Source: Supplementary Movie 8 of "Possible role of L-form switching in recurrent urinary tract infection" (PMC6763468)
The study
The authors work with E. coli isolated from older patients with recurrent urinary tract infection. They ask how these bacteria respond to antibiotics that target the cell wall, in culture, in urine and inside a living animal.

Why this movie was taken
Transparent zebrafish larvae let single bacteria be seen in a living host. Walled E. coli of patient strain ST144, carrying a plasmid for cytoplasmic YFP, were injected into the tail fin of an anaesthetised wild-type larva 3 days after fertilisation. According to the text, phosphomycin, which blocks cell-wall precursor synthesis, was present (injected intravenously and added to the medium at 0.4 mg/ml). Left panel: transmitted light (phase contrast); the paper says striations in such images are cartilage structures of the fin. Right panel: YFP fluorescence, in white, marking the bacteria. Zeiss LSM 880, ×63 oil objective, larva kept at 33 °C. There are 8 frames; the text describes about 40 min of imaging, but the frame interval is not stated. No clock or scale bar is visible.

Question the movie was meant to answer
What happens, if anything, to the shape of individual bacteria in the larva over the imaging period?

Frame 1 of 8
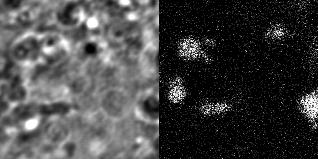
The system is E. coli inside the tail-fin tissue of a living zebrafish larva, where host cells, tissue fluid and cartilage surround them. A walled E. coli keeps its rod shape because a peptidoglycan mesh resists turgor, and elongation machinery keeps inserting new wall material along its sides. Phosphomycin inactivates MurA, the first committed enzyme in making peptidoglycan precursors. Wall-cutting enzymes keep working, so the mesh should weaken; in other settings, cells then burst or, if osmotically protected, survive as rounded wall-deficient forms. The experiment asks which fate follows in a host, where tissue fluid might or might not cushion the cell.

At this first time point the bacteria are already mixed in shape. One is clearly a rod: its YFP forms a short bar that matches a dark, phase-dense bar in transmitted light, so it probably still has a load-bearing wall and holds its cytoplasm. Other YFP-positive bodies are broader and rounder, including one overlying a large rounded phase-dark structure with smaller fluorescent patches beside it. These may have begun losing their wall under the drug, but rods seen end-on, small clusters, bacteria inside host phagocytes or defocus could look similar. The rod is therefore the most informative cell to follow.

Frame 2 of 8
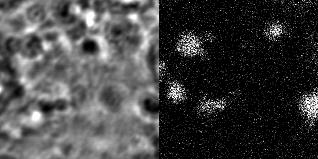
The rod is beginning to lose its even, cylindrical outline while still holding its cytoplasm. In transmitted light its dark body now looks slightly shorter and has two lobes with a narrower waist between them. Its YFP is likewise broader toward one end but not clearly dimmer, so the envelope has not burst. With MurA blocked, a wall that is cut but not replaced would probably yield unevenly, letting turgor widen the weakest stretches first. A division constriction, or two cells lying end to end, would also give a waist, and the surrounding tissue has shifted in focus, so this is only a possible first step.

The neighbouring bacterium, an upright oval before, now has a more compact, nearly round YFP body, which fits rounding but also a tilt out of the focal plane. The other bacteria keep their broad, rounded forms and their YFP, with no sign of lysis.

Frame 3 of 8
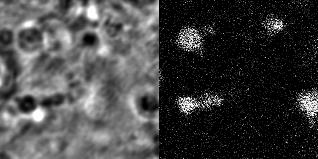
The rounded neighbour has moved through the tissue and now lies against one end of the rod. It was a separate cell before, so this pairing is an encounter, not division or budding. Its displacement relative to the rod shows they were not fixed together; flow, a host cell carrying it or its own motility could be responsible. In transmitted light it is now a compact dark ring with a paler centre, somewhat wider than the rod and matched by its YFP. That strengthens the case for real rounding over a rod seen end-on, although focus still matters.

The rod keeps its length, its two lobes and its YFP. The persistent waist makes a focus artefact less likely, but constriction, two cells end to end and uneven wall yielding all remain possible. The largest YFP body now matches a sharply bounded circular outline with dark inclusions, either a swollen wall-deficient bacterium or a host compartment holding bacteria. None has visibly lysed.

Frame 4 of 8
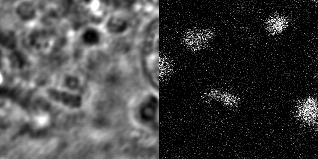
The rounded neighbour leaves the rod within this interval, so their contact was brief. The tissue drifted only slightly, so the neighbour itself moved away or out of the focal plane. A YFP body cut off by the edge of view is now more exposed, but one was already there, so it need not be the neighbour. Lysis cannot be inferred.

At least one bacterium still keeps a rod shape under phosphomycin. An elongated YFP body matches a slanted, phase-dark bar and is as bright as the earlier rod, so it is probably that rod. It has turned and shifted more than the tissue did, which makes this the weakest link in following it. Its waist has not deepened, which weakens the case for division. Its YFP is about a fifth longer, but tilt prevents reading that as growth. A pale-centred ring beside it has no measurable YFP, so it is probably a host structure.

The upper bacterium has a clearer outline and brighter YFP, as swelling or a change of focus would give. The bacterium toward the opposite edge of view is a dark ring with a paler centre, about twice as wide as the rod, and fits wall weakening with cytoplasm retained. The curved boundary of a large, probably host, cell lies close to it. The largest YFP body fully in view is dimmer and patchier, probably from defocus.

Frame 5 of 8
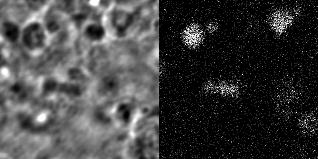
A large, granular, probably host, cell with a bright margin now lies against the place where the bacterium near the edge had been, and that bacterium has lost most of its YFP. Only two diffuse patches remain, one over the granular cell and one over neighbouring tissue. Uptake by a phagocyte, displacement out of focus or lysis could each explain this. In the paper's other larva movies, large granular cells also show diffuse signal in this channel, so the patches need not be YFP released from a burst bacterium.

The long bacterium is becoming less like a uniform rod, although its total YFP is unchanged. In transmitted light it now resolves into a rounded, dark end joined to a bar by a paler gap. The end holds YFP too, but only about a third as much as the bar. Uneven yielding of an under-repaired wall could make one end bulge, but two touching cells or late division fit as well; the clearer gap revives the division reading. The end is far dimmer than the rounded neighbour was, so it is unlikely to be that cell seen again. The ring beside it still lacks YFP.

The largest YFP body fully in view again fills a sharp, nearly circular outline, so its patchiness in frame 4 was probably defocus; a swollen wall-deficient bacterium or a phagocyte compartment remains possible. The upper bacterium's YFP is about twice its first value, through better focus, swelling or both.

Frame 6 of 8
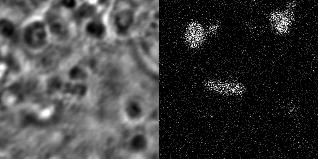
The long bacterium still holds its cytoplasm, but its body is becoming more uneven. In transmitted light the bar has broken up into several dark lobes with paler material between them, and the end away from the rounded body looks broader and curved. Its YFP nevertheless runs as one continuous band along the bar and the rounded body, with no dimming. If MurA is blocked, a wall yielding at several weak points could look like this. Division, touching cells or overlying host granules could too; continuous YFP cannot settle it at this resolution.

The upper bacterium's YFP now coincides with a pale-centred oval outline, and the largest body fully in view still fills its circle, so both remain candidates for wall-deficient cells with intact membranes.

Near the edge, the granular host cell has gone from view and the diffuse patches have gone with it, which fits their belonging partly to that cell. A dark, haloed body remains in this region with a faint YFP trace over it. If it is the former bacterium, it is out of focus rather than emptied, because a lysed cell would turn pale in phase contrast; its position has shifted enough that its identity is uncertain. Lysis and removal by the host cell therefore stay open.

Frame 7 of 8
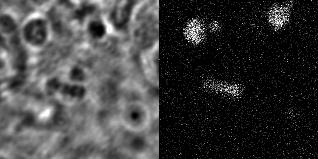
The long bacterium has still not collapsed into a sphere, so any loss of wall support remains partial. In transmitted light its bar is again a compact, dark body with shallow lobes, so the break-up in frame 6 was probably at least partly a focus effect rather than progressive yielding. Its YFP is slightly lower overall and no wider on average; it now rises from the rounded end toward the far end of the bar. The rounded end still carries a little over a third of the bar's signal, as it has since it first became distinct, so cytoplasm is not visibly draining from one part into the other. Two touching cells, a late division or one cell with a bulging end all remain possible.

The largest body fully in view keeps its diameter and its YFP inside a sharp circular boundary, and its small companion is still a separate, dimmer body. If these are wall-deficient cells, their membranes are holding against turgor, as osmotically protective tissue fluid would allow. The upper bacterium's YFP is a more compact oval of unchanged total brightness, consistent with rounding or reorientation. Near the edge, a faint YFP trace still lies over a dark spot inside a bright ring, the look of a body out of focus, so this adds no evidence for lysis.

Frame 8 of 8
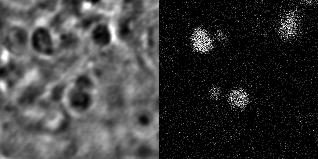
The clearest change of the movie comes here: the long bacterium's main body goes from bar to near-sphere within one interval while keeping its YFP. It is probably the same cell, because the body, its weaker partner and the dark lobe beside it all moved together with the tissue and kept their spacing. The round body is about 1.7 times as wide as the bar was, roughly what the bar's volume would give as a sphere. With MurA blocked, the weakened wall probably stopped holding the rod shape, leaving turgor to round the cell within its membrane; in culture, phosphomycin makes walled E. coli spherical (PMC7991099). Retained YFP argues against lysis, and tissue fluid may be protecting the cell osmotically.

No intermediate was caught, and a rod swinging end-on remains possible. In the paper's movie of E. coli dividing in a larva, a dark, haloed round body also replaces a rod between two frames, and it too looks wider than that rod.

The former rounded end is now a separate YFP body, nearly as bright as before. The continuous band in frame 6 was therefore probably two closely placed bodies; whether they were once one cell remains unknown. The adjoining dark lobe still lacks YFP, probably host material. The outline of the largest body fully in view has become oval but its YFP shape has hardly changed, so tilt or focus is likely. The upper bacterium is dimmer and more diffuse, perhaps defocused.

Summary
*E. coli* keeps its rod shape only while new peptidoglycan replaces what its own enzymes cut. Phosphomycin blocks precursor synthesis at MurA, so turgor should round a cell unless it bursts. Times here are approximate: 40 min evenly spread over eight frames gives about 6 min per interval.

From the start, one bacterium was a rod and others were already broad or rounded. By frame 3 (about 11 min) the rod had a shallow waist, and a separate, rounded bacterium lay against its end; by frame 4 that neighbour was gone from view. Through frames 4–7 (about 17–34 min) an elongated YFP body persisted, uneven but not collapsing. The rounded end seen from frame 5 held about a fifth of the neighbour's YFP, so it is probably not that cell. By frame 8 (about 40 min) the bar had become a near-sphere that kept its YFP, with the weaker body beside it. The largest YFP body fully in view stayed broad and fluorescent throughout, and the upper bacterium's YFP about doubled by frame 5, possibly through focus. The bacterium near the edge lost most of its YFP in frame 5, when a large granular, probably host, cell appeared beside its place. A dark, out-of-focus body with a faint YFP trace remained in that region, so uptake, displacement and lysis are all open.

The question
Partly answered. At least one bacterium appears to change from rod to near-sphere while keeping its cytoplasm: compare the bar in frames 1, 3 and 5–7 with the rounded, phase-dark body and compact YFP in frame 8. Its width rises about 1.7-fold with YFP conserved, which fits a switch to a wall-deficient form under phosphomycin. Other bacteria were already round or broad, so their transition was not seen. Tracking is good across the last interval, where the cell and its surroundings move together, and weakest between frames 3 and 4. The main weakness is that rounding falls in a single interval with no intermediate, so a rod turned end-on is not excluded; a similar rod-to-round replacement occurs in the paper's movie of *E. coli* dividing in a larva. YFP reports cytoplasm, not wall, so wall loss itself is inferred. This movie has no untreated larva and shows no regrowth, so neither cause nor survival is established.

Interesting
1. The rod appears to round late and abruptly, while neighbours look round from the start. In the paper's urine movie, rods of this strain bulge locally before rounding, an intermediate not clearly seen here. Bacteria may differ in growth rate, wall reserve or local drug exposure, since a slowly growing cell would deplete its wall more slowly. Confidence is low to moderate, from one cell. Faster z-stacks with a fluorescent D-amino acid label would test it and exclude an end-on view.

2. A granular cell lies where the edge bacterium loses its YFP, and in frame 8 one bright outline seems to surround both the rounded bacterium and a dark lobe without YFP. Some bacteria may lie in or be taken by host phagocytes, whose compartments could shelter them or degrade their walls; lysozyme and macrophages promote wall-deficient forms in Gram-positive bacteria (PMC5847170). Confidence is low, because phase halos look similar and the host cell is unlabelled. Larvae with labelled macrophages or neutrophils, with and without drug, would tell.

3. The rounded bacterium travels to the rod's end by frame 3 and has left by frame 4. Flow, host-cell transport or motility could move it; confidence in the encounter is moderate, in its cause low. Non-motile mutants and inert beads would separate these.

